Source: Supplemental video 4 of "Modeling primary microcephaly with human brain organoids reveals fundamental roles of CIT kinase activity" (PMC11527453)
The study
The authors grow dorsal forebrain organoids from human pluripotent stem cells with different CIT genotypes and film the living tissue, to test what the kinase activity of CIT, a protein of the contractile ring and midbody, does in neural progenitors.

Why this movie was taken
It is part of the live imaging of progenitor division at day 35 of differentiation. The label gives the genotype as CIT KI/KI: both copies carry a missense variant that disrupts kinase function. Which patient-derived iPSC line was used (G106V or D230V) is not stated. Lifeact-GFP (green) labels actin; H2B-mCherry (red) labels nuclei and chromosomes. Single panel, spinning-disk confocal, organoid in a thin microfabricated compartment with Matrigel. The printed clock runs from 00:00 to 07:55, read as hours:minutes because the paper gives 5-10 min intervals over 8-16 h. No scale bar is visible in the frames supplied.

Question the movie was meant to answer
How do progenitors in this tissue go through division: where does it happen, how long does it take, and what is the outcome?

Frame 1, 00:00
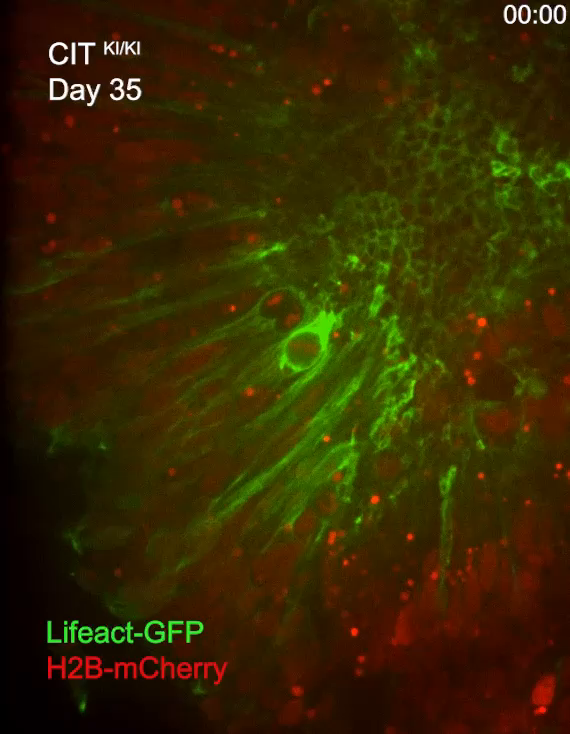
This organoid tissue is a neuroepithelium whose radial progenitors span from an apical, lumen-facing surface toward the outer edge. Their Lifeact-GFP-labelled processes fan outward, while the honeycomb beside them is probably the apical surface seen face-on, with actin belts at the junctions outlining each small endfoot. The brighter, ragged actin between them probably marks the same surface cut obliquely.

In such tissue, nuclei normally migrate to the apical side, cells round up and divide there, and an actomyosin ring cleaves them before the midbody is cut. CIT acts at the ring and midbody, so the movie tests whether progenitors lacking its kinase function can still separate into two daughters after segregating their chromosomes.

At the start, one strongly labelled progenitor lies next to the apical zone, its actin-rich end pointing toward it. A faint, straight bar of H2B-mCherry crosses its round interior, so it is probably already in metaphase with its plate seen edge-on. A fainter neighbour encloses two compact chromatin masses in one outline that is notched on its basal side. This fits late anaphase with a furrow starting from the basal side, although a single frame cannot exclude a lobed, binucleate cell. Scattered compact H2B-mCherry spots may be condensed chromatin from dying cells, though reporter aggregates are also possible.

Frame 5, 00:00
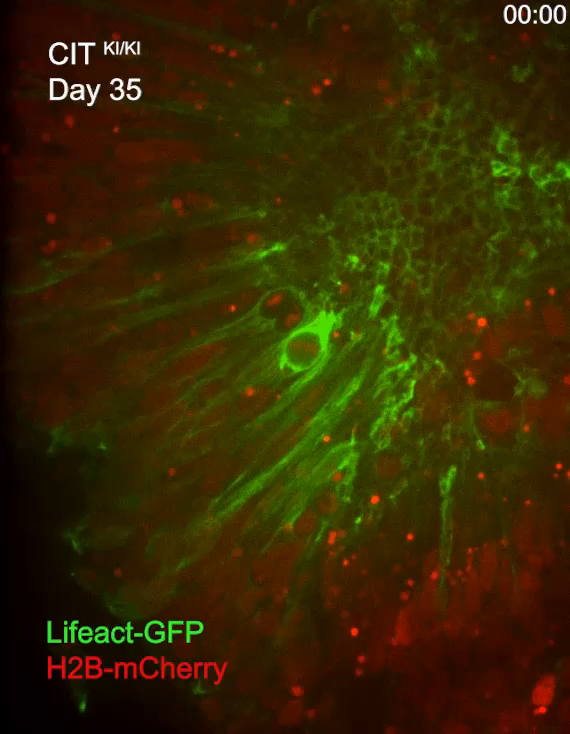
The tissue has not moved on: the clock still reads 00:00, and both the strongly labelled progenitor and its fainter neighbour keep the same actin outline and chromatin arrangement. This is the same time point held on screen, so the stillness says nothing about whether either cell is arrested or how fast division runs.

The neighbour remains the one to follow. Its two H2B-mCherry masses lie apart in a rounded cell close to the apical zone, and the Lifeact-GFP outline dips in on the basal side but does not yet cross between them. If this is a furrow in late anaphase, it should cut between the masses within the next few time points. If the cell is already binucleate, or if a furrow forms and then regresses, both masses will end up in one outline, as expected when cytokinesis fails.

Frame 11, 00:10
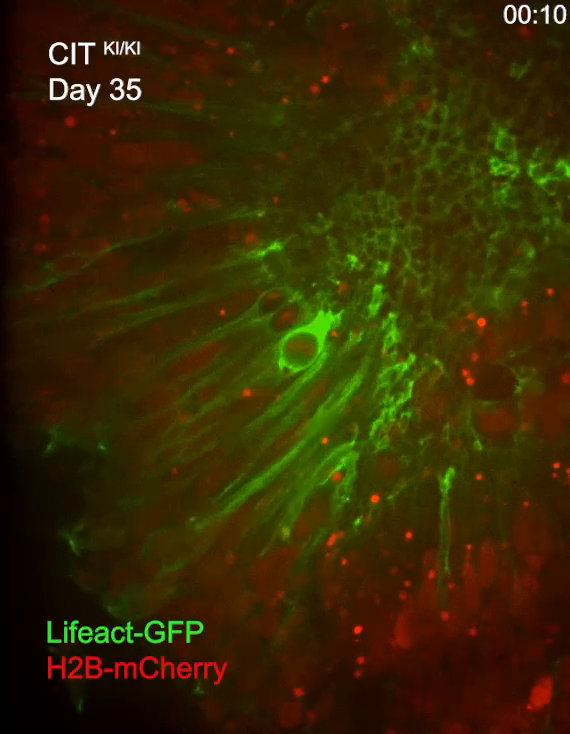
The fainter progenitor is cleaving. At 00:00 its two H2B-mCherry masses shared one notched outline, but by 00:05 a Lifeact-GFP boundary lies between them, and at 00:10 each sits in its own small, rounded compartment. This favours late anaphase or telophase at the start over a cell that was already binucleate. Probably RhoA-driven actomyosin contraction has pulled the furrow in from the basal side, so the KI/KI cell can segregate chromatin and ingress a furrow next to the apical zone. The outcome is still open: in other cells, loss of CIT function mainly destabilizes the midbody, so a furrow can regress later.

The strongly labelled cell stays in metaphase. Its H2B-mCherry bar is now sharper, a metaphase plate seen edge-on inside a rounded cell. The bright actin may be its cortex or a neighbour wrapped around it, and two separating masses should follow.

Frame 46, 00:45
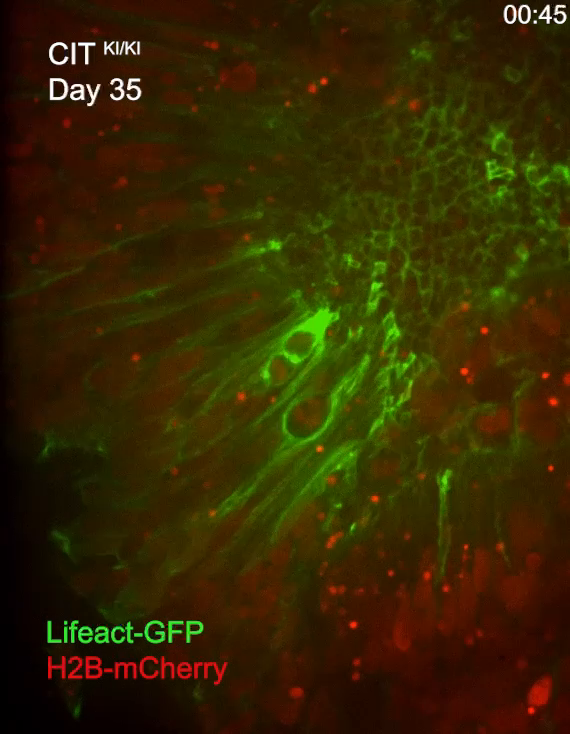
The strongly labelled KI/KI progenitor has divided its chromatin and furrowed. Its plate holds to 00:15, chromatin has left the middle by 00:20, the cell is pinched around two H2B-mCherry masses at 00:25, and a Lifeact-GFP boundary separates them by 00:30. Anaphase and ingression therefore take roughly 10-15 minutes, so the kinase mutation does not block either step here. The daughters lie stacked along the radial axis, the one nearer the lumen keeping the actin-rich end. They remain partitioned at 00:45, but abscission cannot be seen.

The fainter pair behaves differently. The boundary that split it weakens at 00:10-00:15 and is barely detectable by 00:20, while its two masses soften into elongated nuclei lying side by side within what looks like one outline until about 00:35. The adjacent strong cell stays sharp, so a general focus change does not explain this. Furrow regression leaving a binucleate cell is the result expected from a weakened midbody, but cortical actin loss or a tilt of this pair alone could also hide a thin partition.

A second progenitor's cell body swells within its radial process at about 00:30 and moves apically, rounding up by 00:45 with its basal process still attached and patchy chromatin inside. This fits apical nuclear migration leading into mitosis, though no plate is visible yet.

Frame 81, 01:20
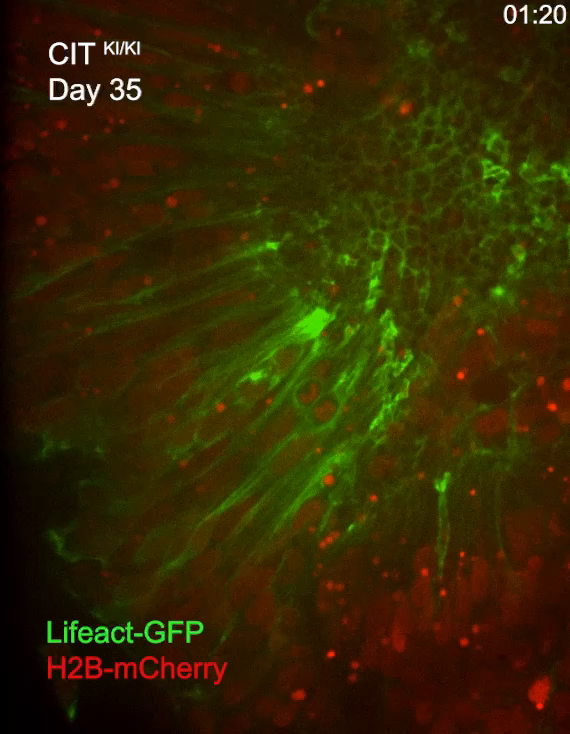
The second KI/KI progenitor has gone through anaphase and cleaved, confirming that its apical swelling was entry into mitosis. It stays round beneath a Lifeact-GFP cortex until 01:05, then by 01:10 its H2B-mCherry has split into two masses. Actin is concentrated at its basal equator at that point, so the furrow probably starts there and ingresses apically, as in other neuroepithelia. By 01:20 each mass lies in its own small compartment. Rounding to partition takes about 35 minutes, with the split and furrowing taking only the last 10-15. These daughters lie side by side across the radial axis, unlike the stacked first pair, so division orientation varies between these two cells.

The strongly labelled pair stays separated. The apical daughter elongates, probably resuming interphase shape, while the basal daughter's outer cortex fades and actin gathers on its apical face, facing its sister. By 01:20 that face is a bright patch, with the basal daughter's soft nucleus still just beneath it. I see no furrow regression in this pair, but abscission remains unresolved.

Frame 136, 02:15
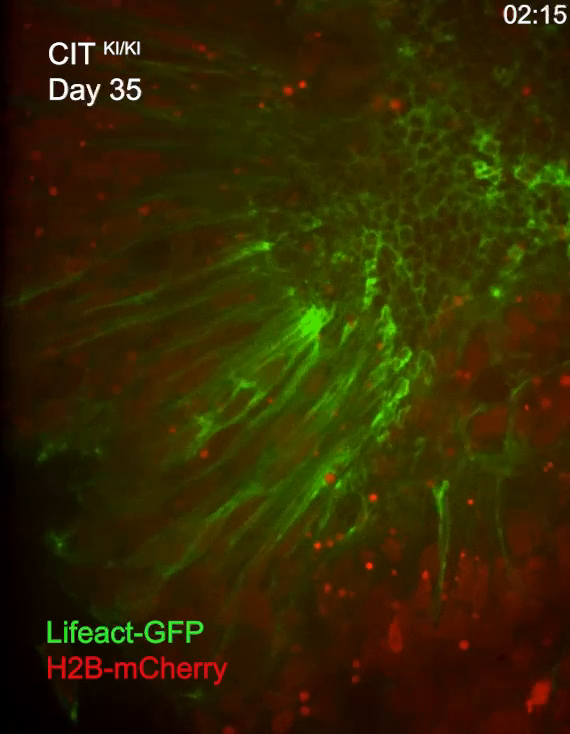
The two sister pairs are leaving their rounded mitotic state with different degrees of visible separation. In the strongly labelled pair, two soft H2B-mCherry nuclei stay in separate compartments through 02:15. Actin remains between them, first as patches at 01:25-01:45, then by 02:00-02:15 as a cup over the apical side of the basal daughter. Nearly two hours after furrowing this pair has not visibly become binucleate, although a thin bridge would not be resolved. A second actin-rich, ragged front appears basal to the basal daughter's nucleus by 02:10-02:15. That daughter is probably rebuilding its basal process, though a neighbour could own this actin.

The second pair's partition is in doubt. By 01:25 its H2B-mCherry masses are larger and pressed together, probably as chromatin decondenses and nuclei re-form, while the Lifeact-GFP boundary seen at 01:20 is hard to find. By 01:35 the shared outline is fading too. This could be furrow regression, as expected if weakened CIT signalling destabilizes the midbody, but the outer cortex fades as well, so cortical actin loss during re-spreading or drift out of focus fits equally. I would not call it binucleate.

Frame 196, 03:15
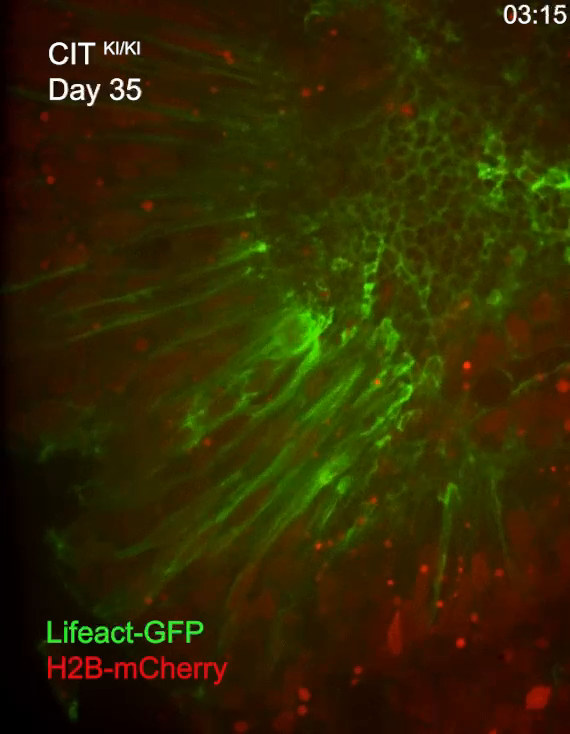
Another KI/KI progenitor is probably entering mitosis beside the apical zone. Until 02:55 the tissue just basal to the bright apical actin focus holds only slender processes. By 03:05 a rounded body with weak H2B-mCherry inside has appeared against the focus, and by 03:15 it is larger, with a broad Lifeact-GFP rim. This speed fits the end of apical nuclear migration followed by cortical rounding, as in the second progenitor, although no metaphase plate is visible and a cell shifting into focus could contribute.

It is probably not a daughter of the first strongly labelled division, because a compartment with its own faint nucleus still lies just basal to it, where the apical daughter was. Re-entry within three hours would also be surprising: human organoid progenitors have been measured to cycle in about 46 hours (PMC5110243).

The branched basal actin keeps remodelling but its front barely advances, so outgrowth of the presumed basal process has slowed. The first pair's compartments become harder to tell from their neighbours after about 02:30, but I see no merging of its nuclei. The second pair cannot be followed well enough to settle abscission or binucleation.

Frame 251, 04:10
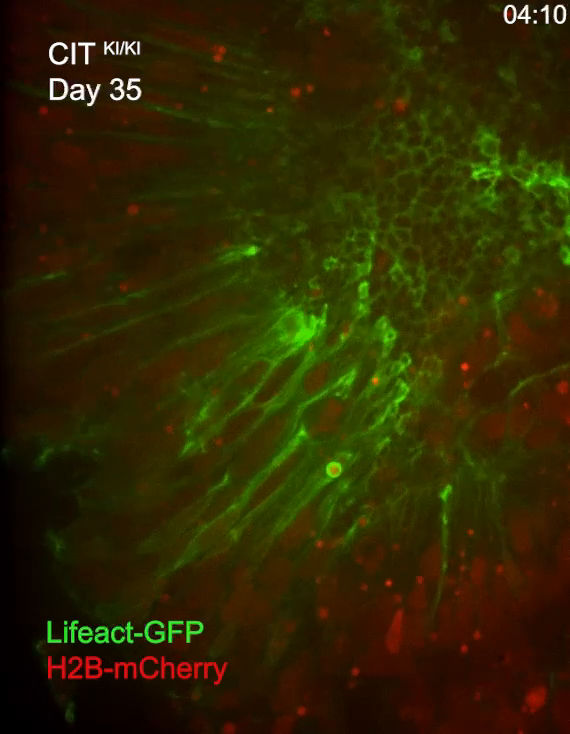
A small KI/KI cell, or a fragment of one, is probably dying. An actin-rich swelling along a radial process at 03:15-03:30 condenses by 03:40 into a compact sphere, and by 04:10 a sharp Lifeact-GFP ring surrounds concentrated H2B-mCherry. It is far smaller than the earlier mitotic cells, so apoptotic shrinkage fits better than mitotic rounding; the ring could be its own cortex or a neighbour's engulfing actin. In other models, CIT loss causes cytokinesis failure and p53-dependent apoptosis, but I cannot trace this body to a failed division.

Nearby, a large, weakly Lifeact-labelled cell rounds up, bending processes around it. Its H2B-mCherry is clumped at 03:50-04:00 and gathered into one mass by 04:10, suggesting prometaphase congression toward a plate, although a lobed or multiple nucleus is possible.

The rounded body at the apical focus shows no plate or split after about an hour, longer than the second progenitor's 35 minutes, so my mitotic-entry reading is weakened; delayed mitosis remains possible.

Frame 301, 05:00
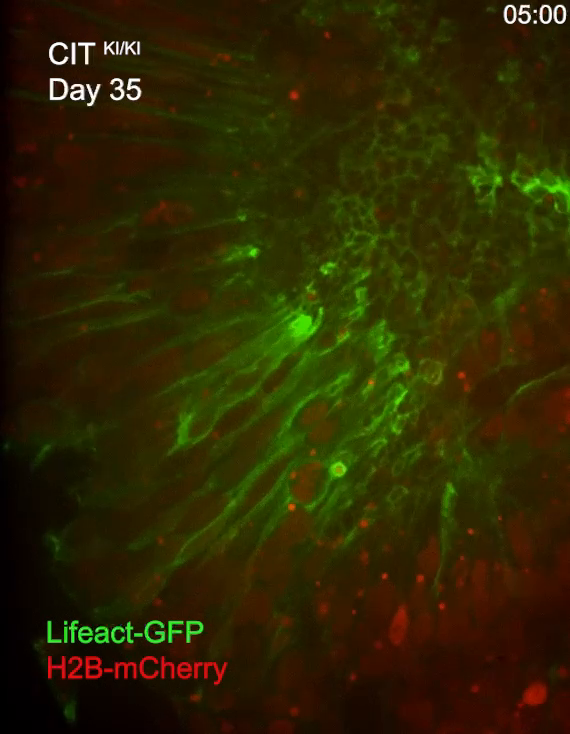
The large, weakly Lifeact-GFP-labelled KI/KI progenitor has divided its chromosomes and furrowed, so its gathered H2B-mCherry at 04:10 was prometaphase rather than a lobed nucleus. The chromatin forms a bar at 04:20-04:25, opens at 04:30 and lies in two parallel plates by 04:35. As they part, a wedge of Lifeact-GFP pushes in from the basal side, and by 04:40-04:45 a thin boundary crosses the whole cell between the masses. Asymmetric, basal-first ingression therefore occurs without CIT kinase activity. By 05:00 the masses are broader, softer and close together, with the boundary fainter but still traceable, clearest on the apical side. This cell is partitioned, although abscission is not visible.

A second cell is suspected to be binucleate before it divides. From 04:25 two rounded, interphase-like H2B-mCherry masses come into view basal to the probable apoptotic sphere and move apically together. At 04:30-04:45 one Lifeact-GFP outline surrounds both, with no boundary between them, and the cell rounds up by 05:00. An earlier failed cytokinesis would produce this, but that division was not filmed, and a deeply lobed nucleus or two overlapping cells remain possible. Its rounded profile is no larger than the second progenitor's.

The rounded body at the apical focus has collapsed into a compact actin patch without any chromatin split, so my mitotic-entry reading was probably wrong.

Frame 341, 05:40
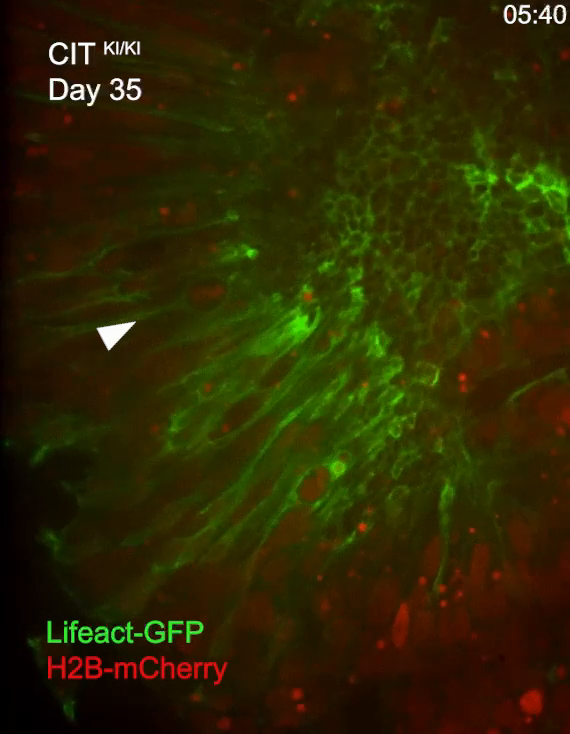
Two more KI/KI progenitors are condensing and gathering their chromosomes, so mitotic entry and congression still work without CIT kinase activity. In the progenitor the authors probably mark with the arrowhead, a faint, diffuse nucleus at 05:00 sharpens by 05:20 into a bar of H2B-mCherry inside a clear, rounded cell body. It is probably a metaphase plate seen edge-on and holds through 05:40 without splitting. The bar lies roughly along the neighbouring radial processes, so anaphase should place the daughters side by side.

The suspected binucleate cell beside the apoptotic sphere has entered mitosis too, so two nuclei, if that is what they were, do not stop it. Its chromatin opens into a hollow ring at 05:25 and a horseshoe at 05:30, as when chromosomes around a spindle are seen nearly end-on. Between 05:25 and 05:35 the cell's profile shrinks by about a quarter, and by 05:40 its chromatin is one brighter, uneven mass. Cleavage that sends a sister out of the plane would do this, but I see no second chromatin set, so a tilt of the cell is equally possible.

The weakly labelled sisters' nuclei fade into soft, touching ovals. Actin still marks the apical part of their boundary, while the basal part can no longer be resolved. The dying body's ring blurs from 05:05 as its H2B-mCherry dims, which suggests a shift in focus more than fragmentation.

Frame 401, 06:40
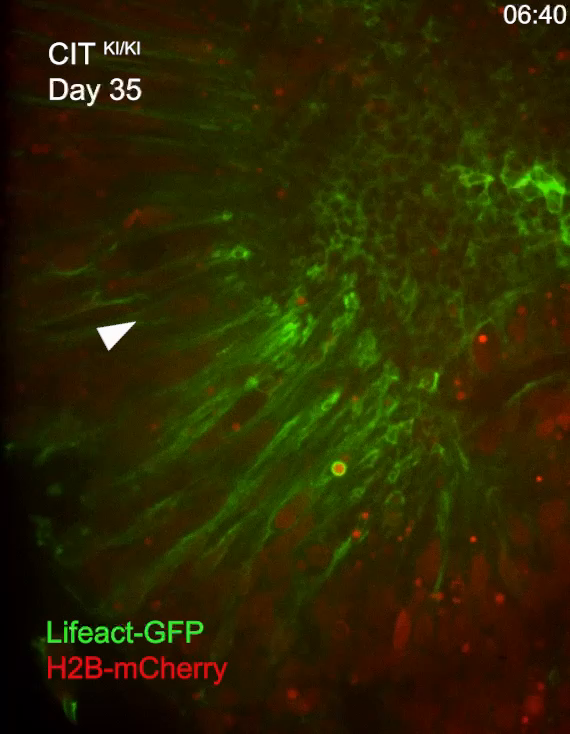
Both KI/KI progenitors that were in mitosis at 05:40 leave it here. In the marked cell, the H2B-mCherry bar broadens at 05:45, and by 05:50 a compact mass lies at one flank of the cell, displaced across the former plate, with only faint chromatin on the opposite side until about 06:05. This is what anaphase looks like when one chromosome set stays in the plane and the other tilts out of it. The compact mass persists to 06:15, then swells into a single, softer, rounded nucleus by 06:25-06:35, probably a re-forming daughter nucleus. I cannot see a Lifeact-GFP furrow or the sister clearly, so partition or rejoining cannot be judged.

The cell beside the dying sphere stops being round: from 05:45 it becomes teardrop-shaped, tapering toward the apical side, around one notched, softening nucleus. By 06:40 that nucleus lies farther basally, consistent with decondensation and basal nuclear migration. It could be one daughter of a division tilted out of plane, or a nucleus restored after failed segregation, so it does not prove binucleation.

The probable apoptotic sphere shows a sharp actin ring around condensed H2B-mCherry from 05:45. It persists, apparently uncleared.

Farther basally, a nucleus carries a bright chromatin bar along one edge from about 06:10, with a softer remainder beside it. This fits folding or squeezing better than a metaphase plate.

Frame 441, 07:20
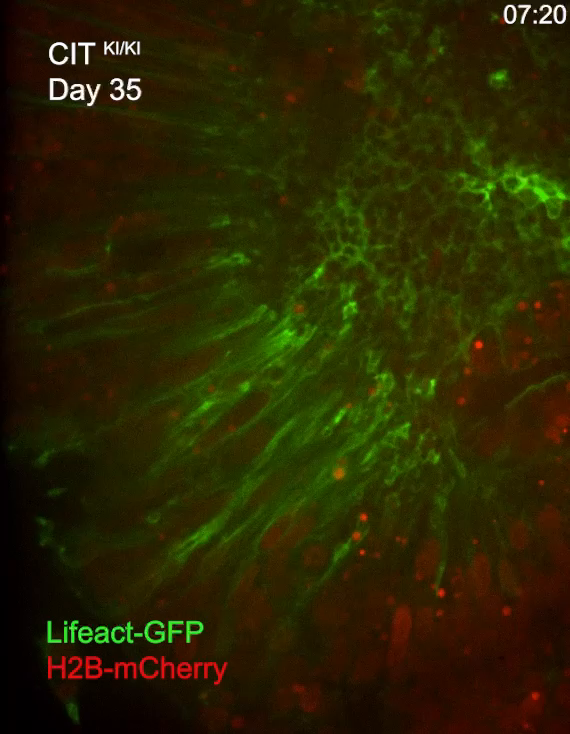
No new KI/KI division can be followed to completion here; the clearest change is in the presumed apoptotic body. It keeps its sharp Lifeact-GFP ring until 07:05, thins by 07:10 and loses it by 07:20, while the H2B-mCherry core persists, softer. Cortical actin breakdown or a maturing phagosome shedding actin would fit, but the ring has blurred and returned before, and other structures also come into or leave focus by 07:20. Either way, the chromatin is still uncleared more than three hours after condensing.

The basal nucleus with a bright edge stays bar-like until about 07:10 without splitting, then fades. That favours folding or squeezing over normal mitosis. Elsewhere basally, a small H2B-mCherry crescent appears at 07:05-07:10 and vanishes, too briefly to separate mitosis from pyknosis.

The soft nucleus near the dying body drifts slightly farther basally, consistent with interphase migration. The marked cell's nucleus also fades and by 06:50-07:00 lengthens along the radial axis, as a progenitor nucleus does on returning to interphase. Its sister and any furrow remain unseen, so its cytokinesis stays unjudged.

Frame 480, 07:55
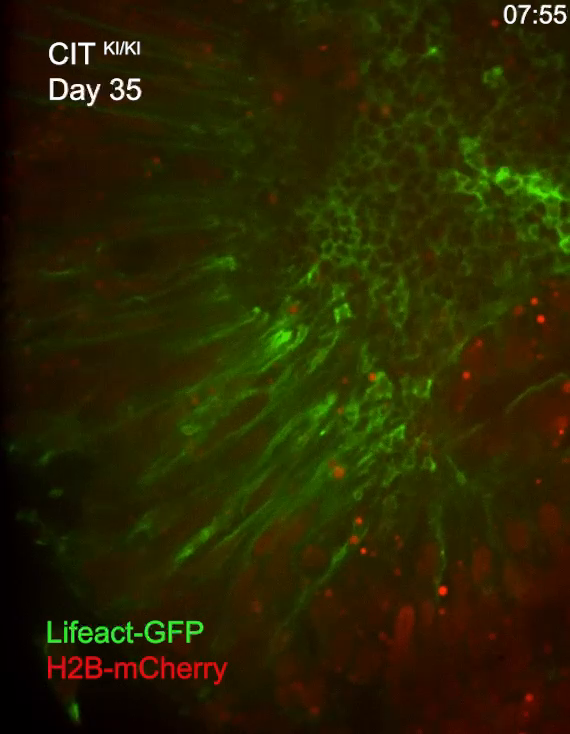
The KI/KI tissue ends without another division that can be followed: no plate, chromatin split or furrow appears in these 35 minutes. The apical honeycomb becomes clearer and more continuous, mainly from 07:45, while some radial processes fade. That is more likely the focal plane settling on the apical surface than new junction assembly, but it shows an apical actin network still in place after eight hours.

The probably apoptotic body stays without its Lifeact-GFP ring, so the loss at 07:20 was not a brief flicker. Its H2B-mCherry core remains, consistent with slow clearance, whether or not a neighbour has engulfed it. Compact H2B-mCherry spots also persist around it.

Overall, progenitors lacking CIT kinase function still round up, segregate chromosomes within minutes and, in four cells near the apical surface, ingress a furrow. What happens afterwards differs: one pair stays visibly separated, two lose their boundary within 5-15 minutes, and one keeps only part of it. A cell that entered mitosis with two H2B-mCherry masses in one outline hints at an earlier failed cytokinesis. Abscission was never resolved, so this movie alone cannot show how often cytokinesis fails.

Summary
This organoid neuroepithelium is built of radial progenitors whose actin-lined endfeet form the apical honeycomb and whose processes run basally. CIT KI/KI progenitors here round up close to the apical surface, align their chromosomes, separate them quickly and ingress a furrow. A faint pair gains a Lifeact-GFP boundary at 00:05, but it is barely detectable by 00:20 while two nuclei remain side by side. A strongly labelled progenitor is in metaphase from 00:00, is partitioned by 00:30, and its daughters' nuclei stay apart to at least 02:15. A second swells apically from 00:30, splits its chromatin at 01:10 and is partitioned at 01:20, though the boundary is hard to see from 01:25. A weakly labelled progenitor separates its chromatin at 04:30-04:35 and is crossed by a boundary at 04:40-04:45. From 04:25 another cell carries two H2B-mCherry masses in one outline, rounds up and is in mitosis by 05:25. The cell the authors probably marked holds a plate at 05:20-05:40 and enters anaphase at about 05:45-05:50, with one chromosome set visible. A small, probably apoptotic body forms at 03:40 and its chromatin persists to 07:55.

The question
The movie answers this partly. Location is fairly clear: the divisions that can be followed occur beside or near the apical surface. Duration is measured in two cells: about 35 minutes from rounding to partition in one (00:45-01:20), and about 45 minutes from clumped chromatin to separation in another (03:45-04:30). Anaphase plus furrowing takes roughly 10-15 minutes. Outcome is mixed and not settled. All four divisions with readable actin formed a partition, so kinase-deficient CIT does not always block furrowing. Only the strong pair stays clearly separated; two boundaries fade within 5-15 minutes and one persists in part. Fading could be furrow regression or loss of a thin actin signal. The cell with two masses at 04:25-04:45 is the best hint of an earlier cytokinesis failure, but that division was not filmed. Loss of CIT is known to cause cytokinesis failure, metaphase delay and abnormal spindle positioning in neural progenitors (PMC12009987). Abscission is never resolved, and without a matched control in this panel, slowing or a failure rate cannot be judged.

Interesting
1. A possibly binucleate progenitor migrates apically and enters mitosis (04:25-05:30). If real, failed cytokinesis does not stop the next cycle, and tetraploid divisions would follow. My confidence is moderate: no boundary is visible between the masses, but a lobed nucleus is possible and the rounded cell is not unusually large. Membrane and centrosome labels, followed back to the previous division, would decide it.

2. Boundaries behave differently between sister pairs: in the faint pair the boundary goes within 15 minutes (00:05-00:20), while in the strong pair actin between the nuclei lasts over an hour. Regression in some cells or a difference in reporter level could explain this. A membrane reporter with a midbody marker, in KI/KI and isogenic controls, would separate these.

3. Division orientation differs: the strong pair is stacked radially (00:30-00:45), the second and weak pairs lie side by side (01:20, 04:40). This could reflect normal variation or altered spindle anchoring. I am confident of the arrangement in this plane, but not of a CIT effect. Measuring spindle angles in 3D in KI/KI and control organoids would test it.

